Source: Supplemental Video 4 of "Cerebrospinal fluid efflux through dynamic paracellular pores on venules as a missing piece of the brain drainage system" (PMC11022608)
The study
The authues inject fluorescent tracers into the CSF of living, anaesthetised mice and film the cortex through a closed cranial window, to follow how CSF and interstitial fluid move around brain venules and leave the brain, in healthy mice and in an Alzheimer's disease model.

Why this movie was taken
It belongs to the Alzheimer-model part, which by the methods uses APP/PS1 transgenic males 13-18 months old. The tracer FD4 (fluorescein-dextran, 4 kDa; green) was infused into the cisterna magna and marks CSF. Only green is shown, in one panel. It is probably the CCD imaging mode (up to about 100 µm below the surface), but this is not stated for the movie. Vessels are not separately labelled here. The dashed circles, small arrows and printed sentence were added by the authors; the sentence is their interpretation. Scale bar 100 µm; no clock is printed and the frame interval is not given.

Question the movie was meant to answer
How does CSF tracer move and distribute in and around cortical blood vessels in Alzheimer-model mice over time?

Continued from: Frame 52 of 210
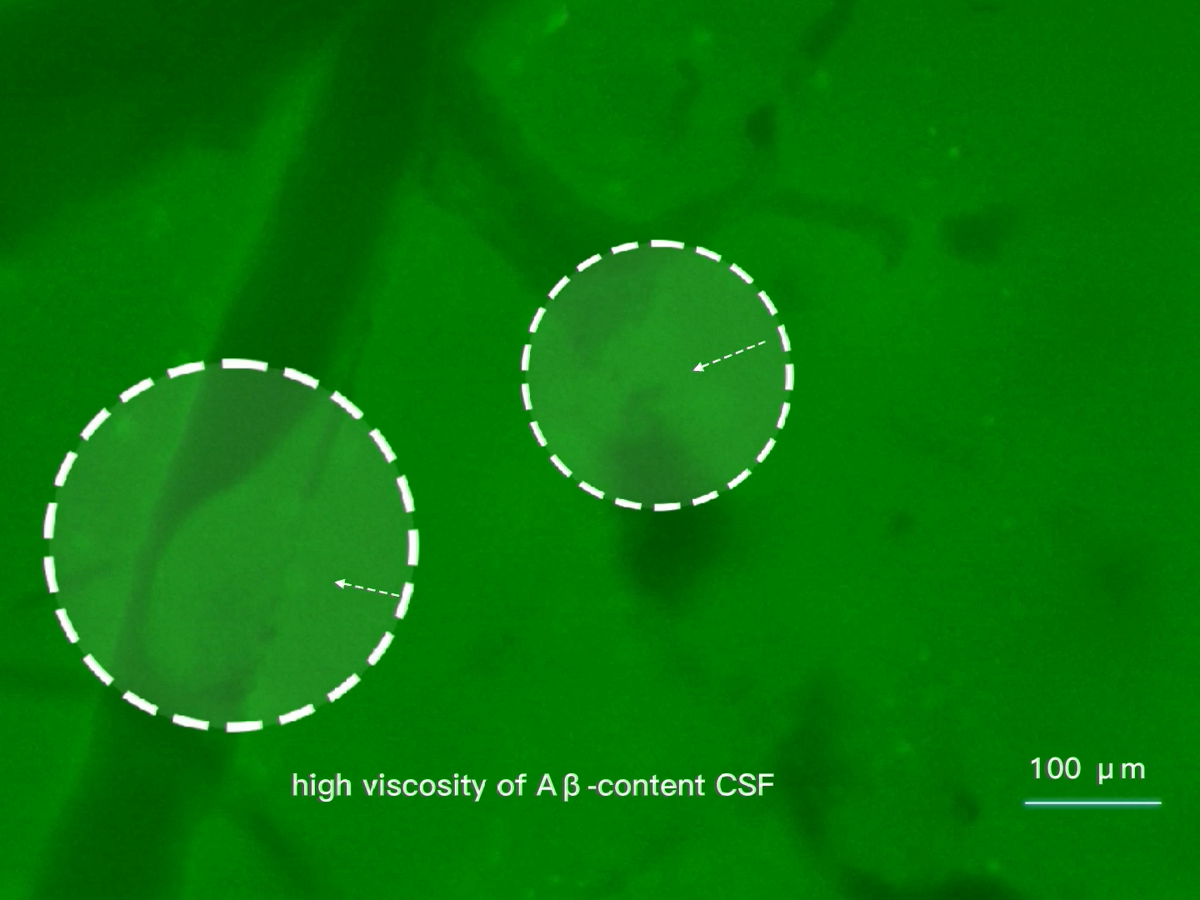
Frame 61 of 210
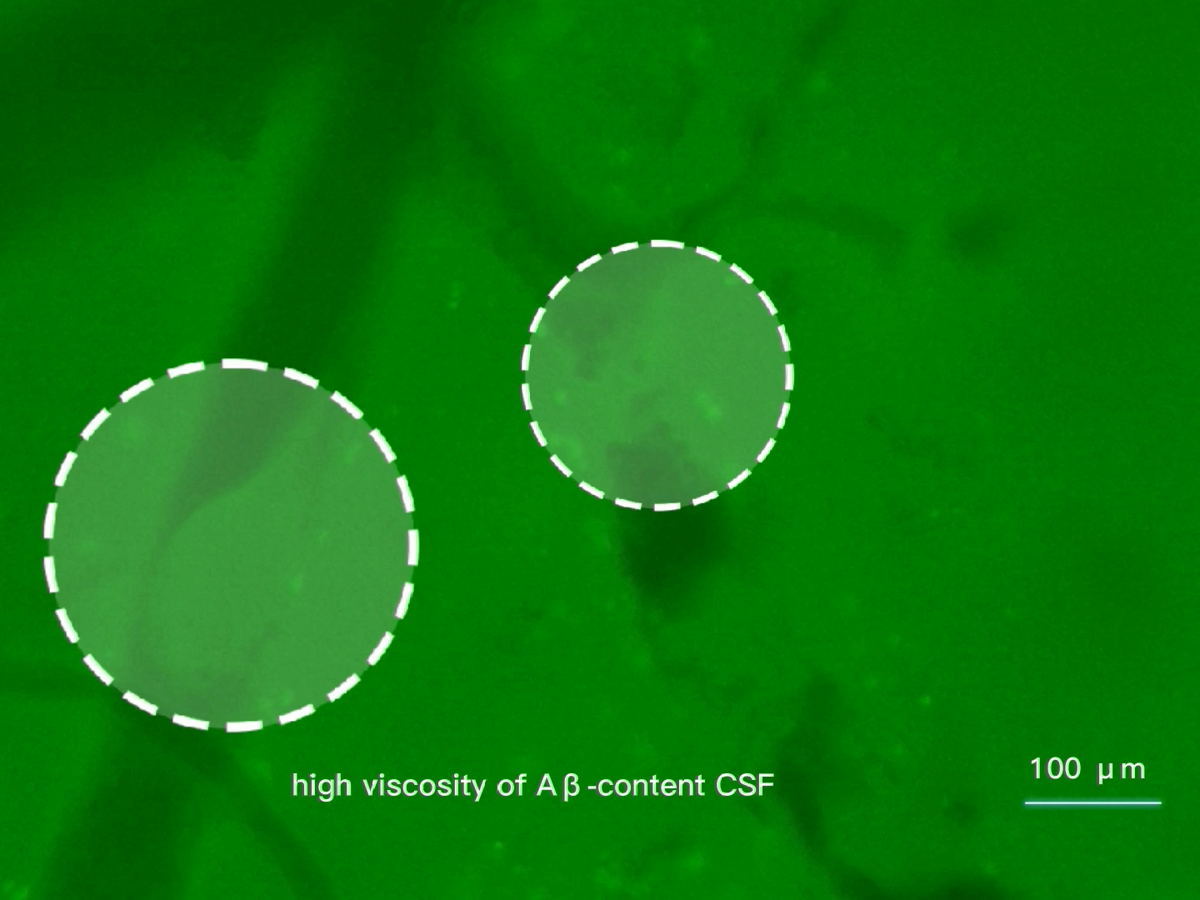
The view shifts to a different depth of the cortex, probably deeper, so the changes show how the vessels are stacked rather than CSF movement. The large venule's walls blur and its neck fades, while a fine, crooked vessel sharpens below the dark patch inside and beneath the smaller circle, leading toward the branch farther down. That patch may be where a vessel turns through the cortex, perhaps an ascending venule.

Partway through, the fine line beside the large venule can be traced past the pocket to the streak near the neck, then pales. Its straight course keeps a constant distance from the opposite wall, so it probably marks the venule's far edge rather than an independent vessel, although a tributary is not excluded.

New bright spots emerge as the venule blurs. They are probably tracer-laden cells or deposits at this depth, not fresh FD4 arriving. The tracer forms no front and the pocket does not shift, so drainage and viscosity remain untested.

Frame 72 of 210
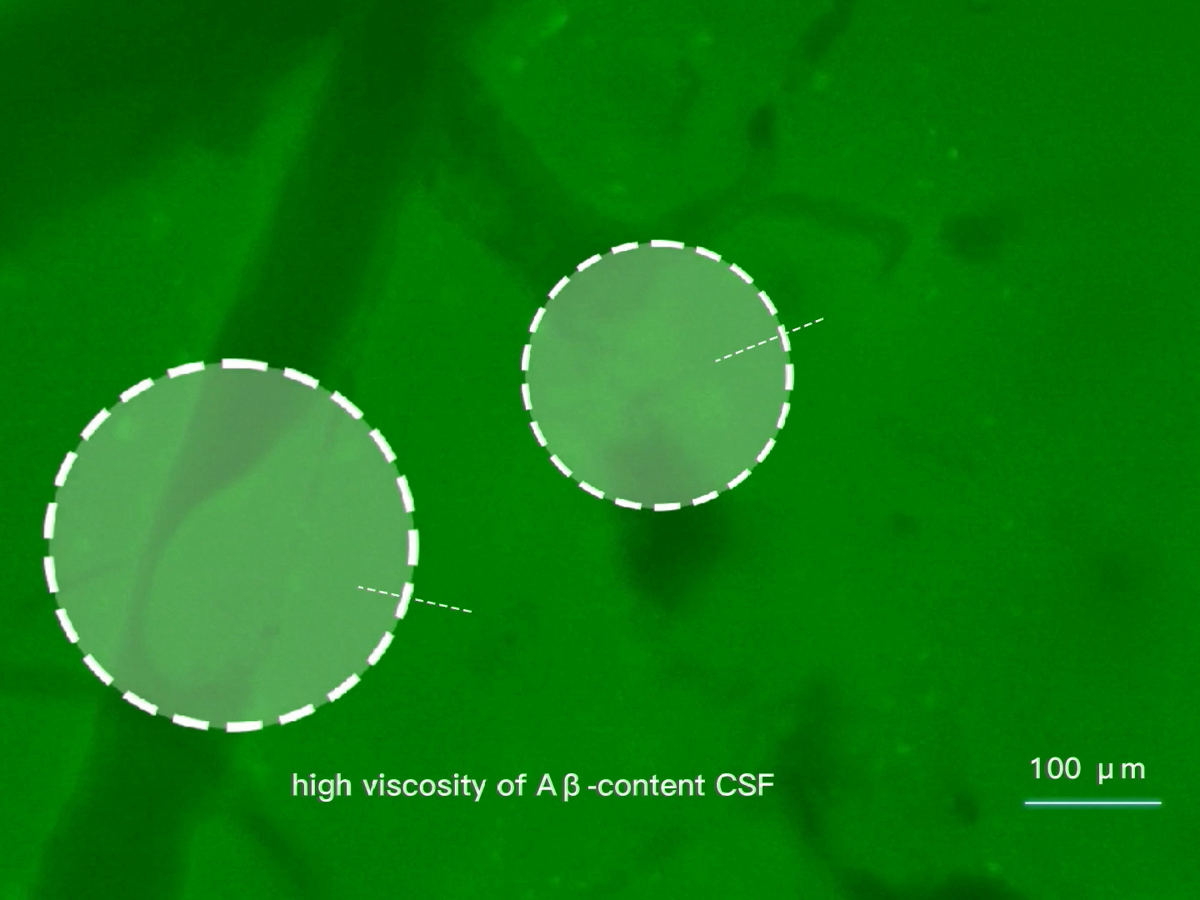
The cortex returns toward its earlier plane of view, so the vessels reappear without having changed their calibre, which supports the depth shift proposed at frame 61. The large venule's walls sharpen progressively, and its neck darkens into a continuous channel curving down to the wide segment below. The small side branch beside the neck and the curved vessel's hook return too, while the crooked vessel beneath the dark patch fades, as expected if it lies at another depth, probably deeper. The patch itself blurs but persists, which would suit a vessel turning through the cortex.

Because trunk and neck sharpen together, the neck is real blood in the venule's plane rather than a vessel leaving focus. It may be a narrowed lumen, or a film of blood squeezed along the straight wall by fluid filling the rest. Venous amyloid is a less likely cause, given its reported absence in this model (PMC7643327).

The bright spot beside the neck fades with the deeper plane while others sharpen near the top, so this is not tracer moving or clearing. FD4 forms no front, leaving drainage and viscosity unresolved.

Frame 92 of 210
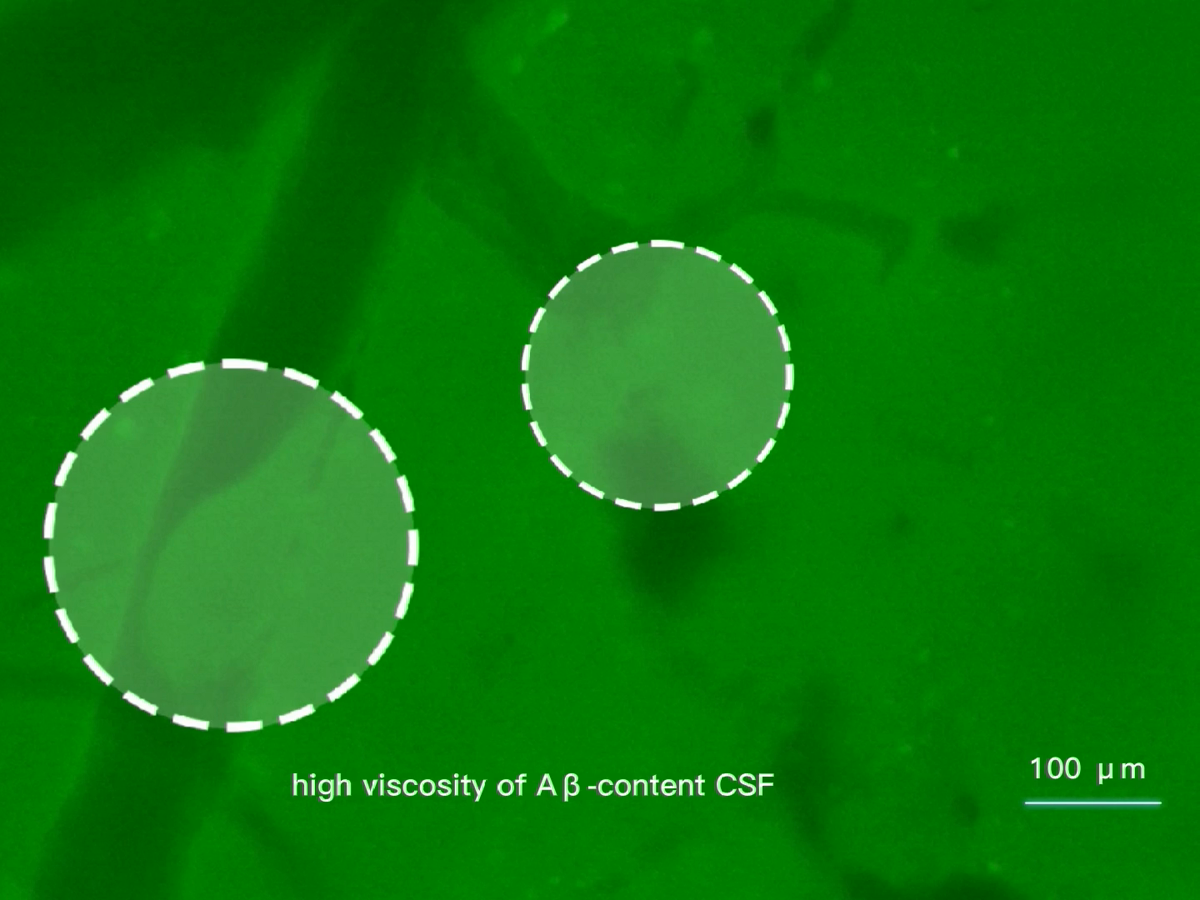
The CSF tracer still shows no net redistribution. FD4 reaches the venule wall without a front or cleared zone, including near the dark patch where a vessel may turn through the cortex. The arrows are drawn and erased, and the discs then fade, without any matching tracer movement. The large venule keeps its wide trunk and narrow neck, and the pocket beside the neck keeps both its rounded ends in place, so nothing is yet being carried along the lumen.

The small dark structures keep changing. The fine line beside the venule is briefly faint past the pocket, then shows mainly a short, dark upper stretch. The curved vessel loses definition toward its hook, and its link to the thin branch weakens. A thinning or uneven layer of red cells could do this, but so could slight tissue movement, to which fine structures are far more sensitive than the wide trunk. CSF viscosity remains untested.

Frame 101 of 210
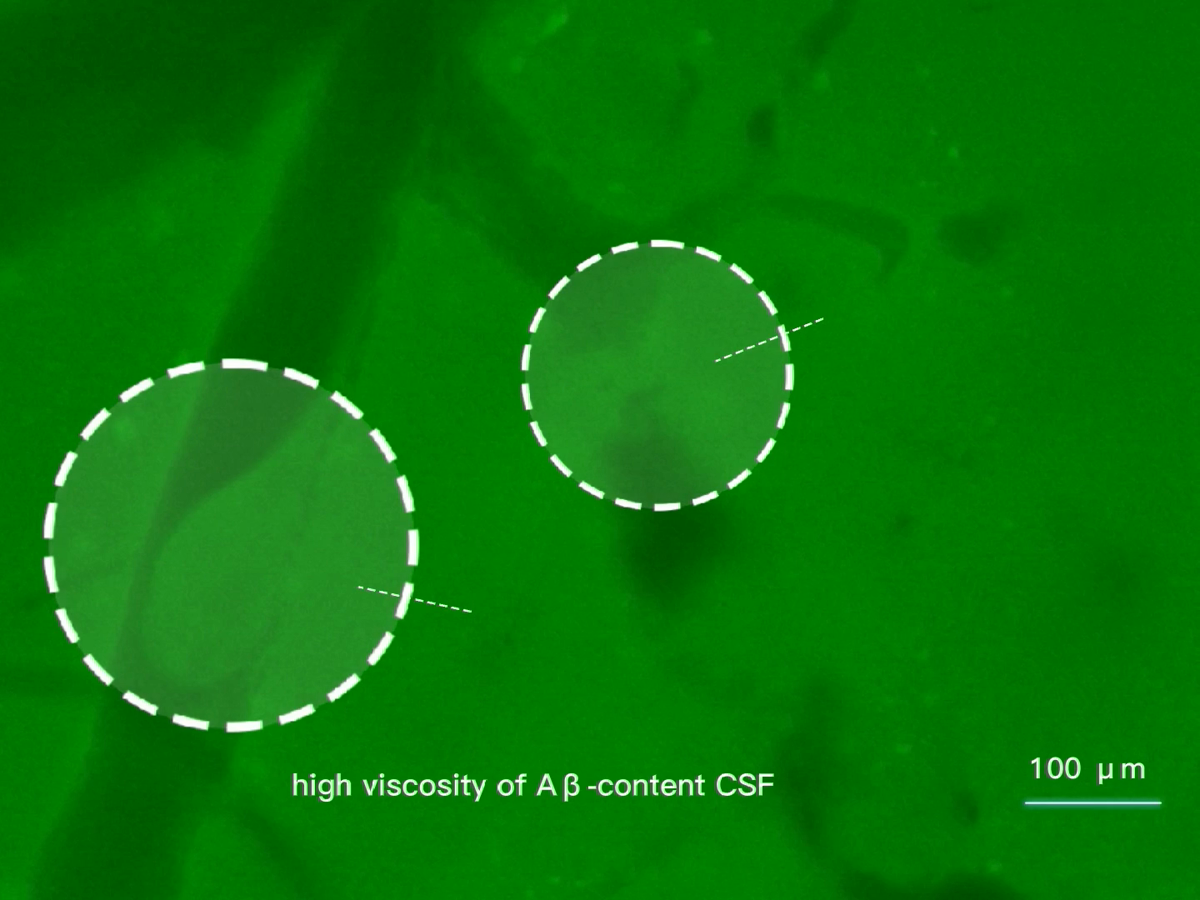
The fine line beside the large venule stays patchy, with the visible part depending on how red cells fill it or on small depth shifts. Its short, dark upper stretch fades early; a thin, beaded line then returns and, by the end, runs faintly past the pocket toward the streak near the neck. It always reappears on the same straight course, in line with the wall of the wide segment below. That fits a beaded film of blood on the venule's far wall at least as well as a tributary. No movement along it can be followed.

The curved vessel's hook darkens again early in the interval and stays defined, so its earlier fading was not lasting loss of blood. The venule keeps its wide trunk and narrow neck, and the pocket does not move measurably.

FD4 still surrounds the vessels evenly, without a front or cleared zone. The lines extending into the circles are the authors' drawing, so CSF drainage and viscosity remain unmeasured.

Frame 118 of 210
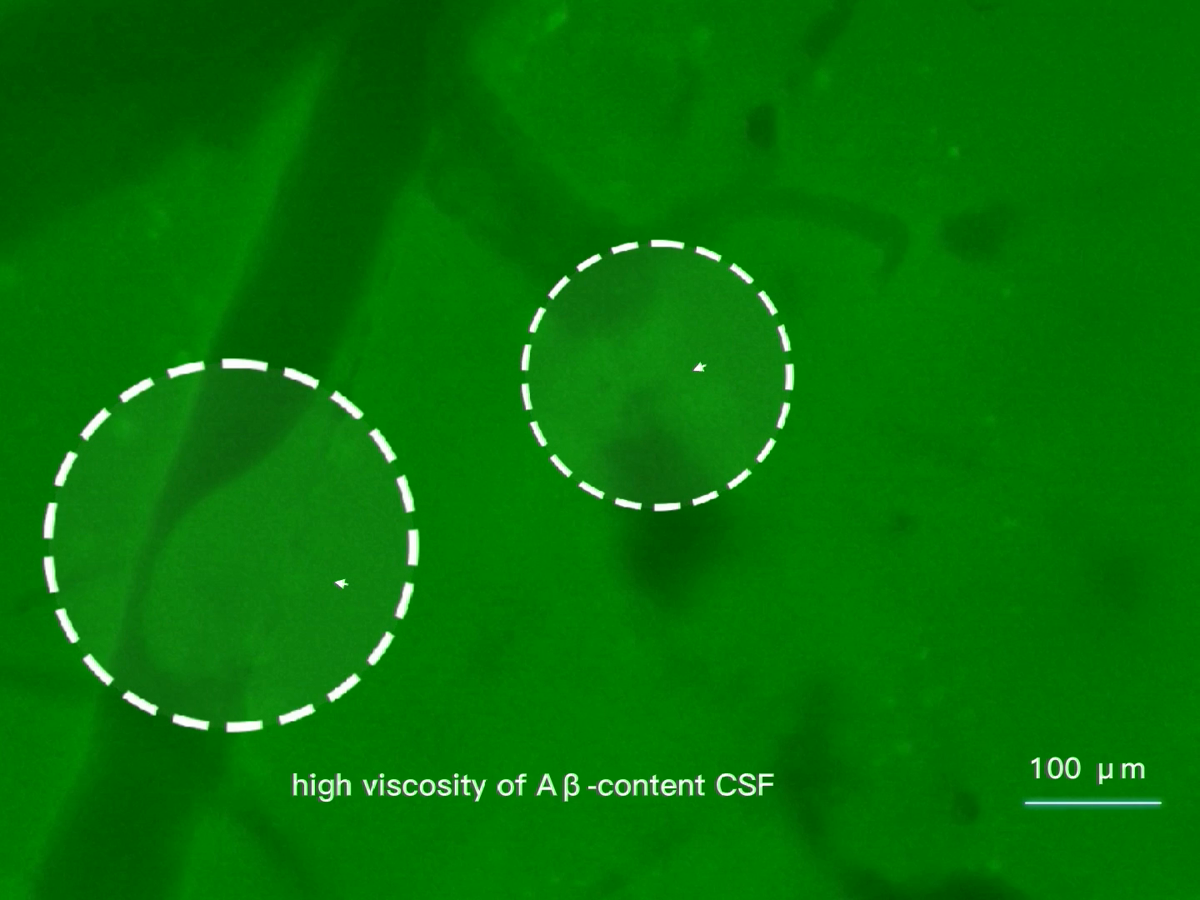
The fine blood-filled structures fade while the large venule stays well defined, which probably reflects a small depth shift or thinning blood layers rather than lasting loss of blood. The fine line beside the venule still shows beaded stretches midway through the interval, then breaks into short pieces and is almost gone by the end, along with the streak near the neck. The curved vessel's hook softens, and several bright perivascular spots pale in the same period. Fixed spots should not dim because red cells redistribute, so their shared fading favours a depth change, though an uneven film of red cells may still add to the line's flicker.

The neck keeps its calibre, and the pocket's two ends shift by no more than about 3 µm, too little to separate from measurement error. FD4 forms no front or depleted zone around the venule, even as the authors' arrows point inward and shrink. The tracer therefore shows neither the implied inflow nor a high CSF viscosity.

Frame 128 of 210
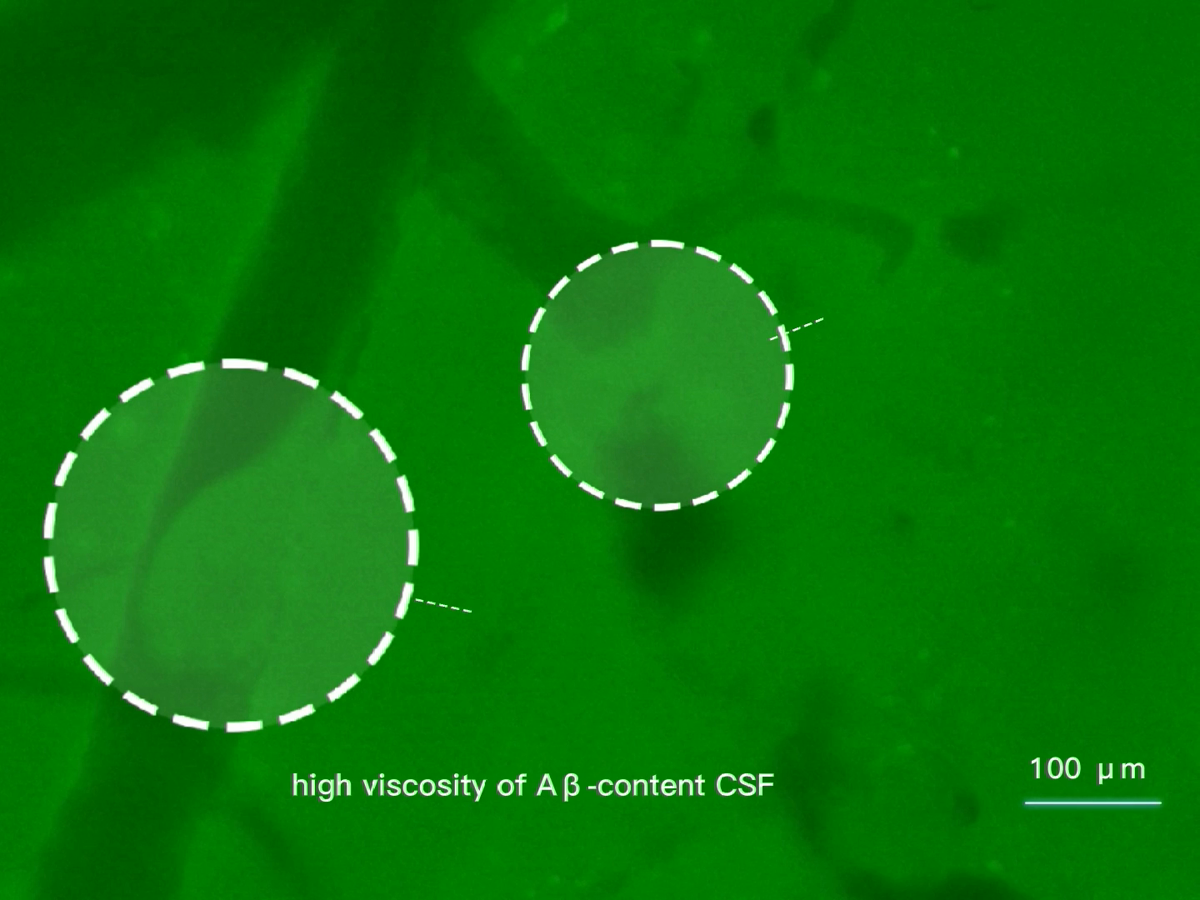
The pocket beside the venule's neck begins to move along the trunk, away from the wide segment below. Both of its ends shift about 7–8 µm, and dark blood rises behind its lower end, whose rounded outline flattens. Fixed landmarks stay in place, so this is not sideways drift of the cortex. Both ends moving the same way suggests a body of fluid carried between two columns of blood, rather than the venule simply dilating, although a changing wall shape could look similar.

The fine line beside the venule regains a dark upper stretch, and the streak near the neck starts to return close to the rising blood, while the part between stays unseen. Blood wetting the far wall at the edge of the pocket would explain that streak. A small return in depth may add contrast, since the broad branch at the top also darkens.

FD4 forms no front or cleared zone in the surrounding tissue. The brightening inside the circles is the authors' overlay, so drainage and CSF viscosity remain untested.

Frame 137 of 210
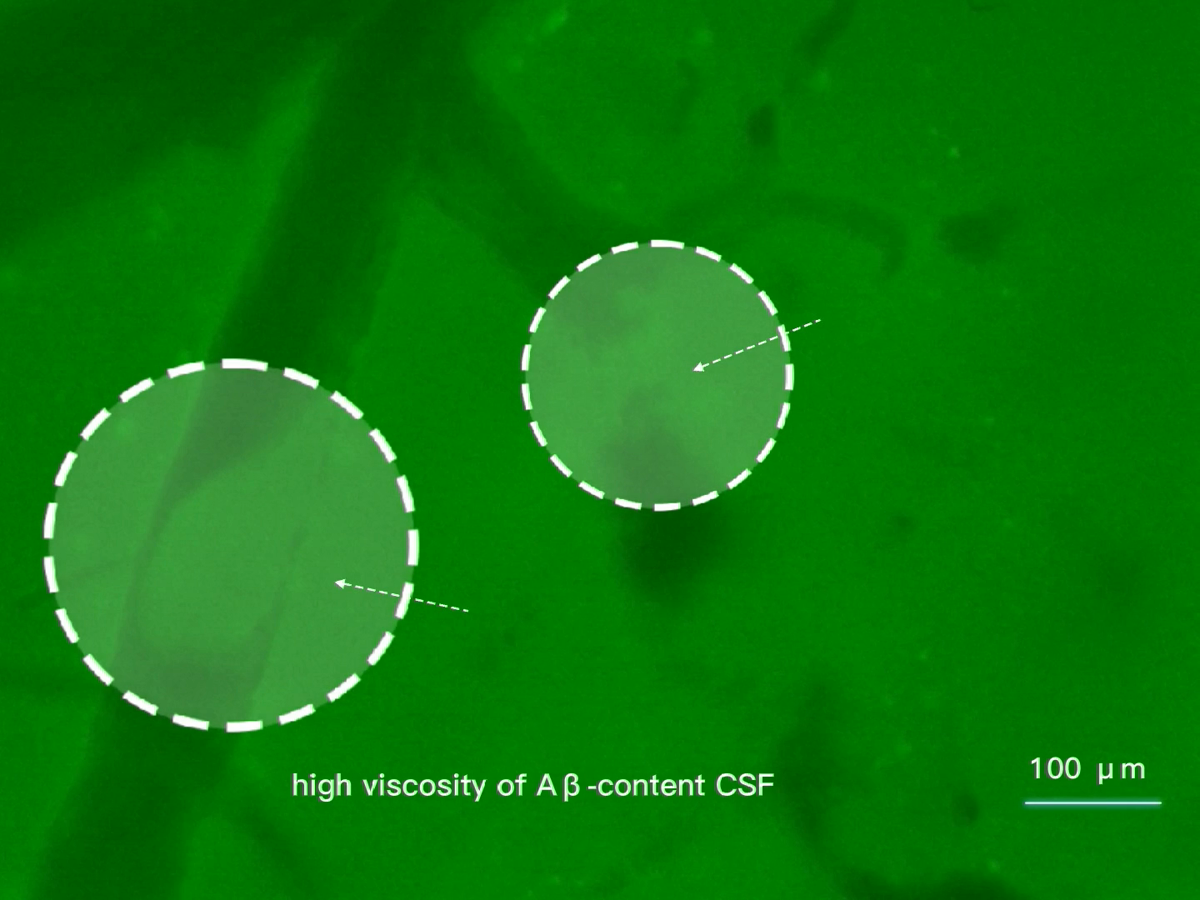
The pocket keeps moving along the venule, and blood continues to fill the lumen behind it. Its lower end advances about 12 µm and its upper end about 6 µm, so it shortens slightly, and the lower neck is swallowed by a broad, dark column. The venule's outer walls do not widen to match, which favours fluid being displaced inside the lumen over a change of wall tone.

The streak near the neck darkens and reaches farther along the far wall as the blood column rises, while the upper stretch of the fine line stays faint. This is what a wedge of blood climbing the wall at the edge of a plug would look like; a tributary filling there remains possible. The curved vessel and its hook pale by the end, which suggests a small depth shift as well.

FD4 in the tissue forms no front or cleared zone. The paling inside the circles is the overlay strengthening, and the inward arrows have no matching tracer movement, so neither drainage nor viscosity is shown.

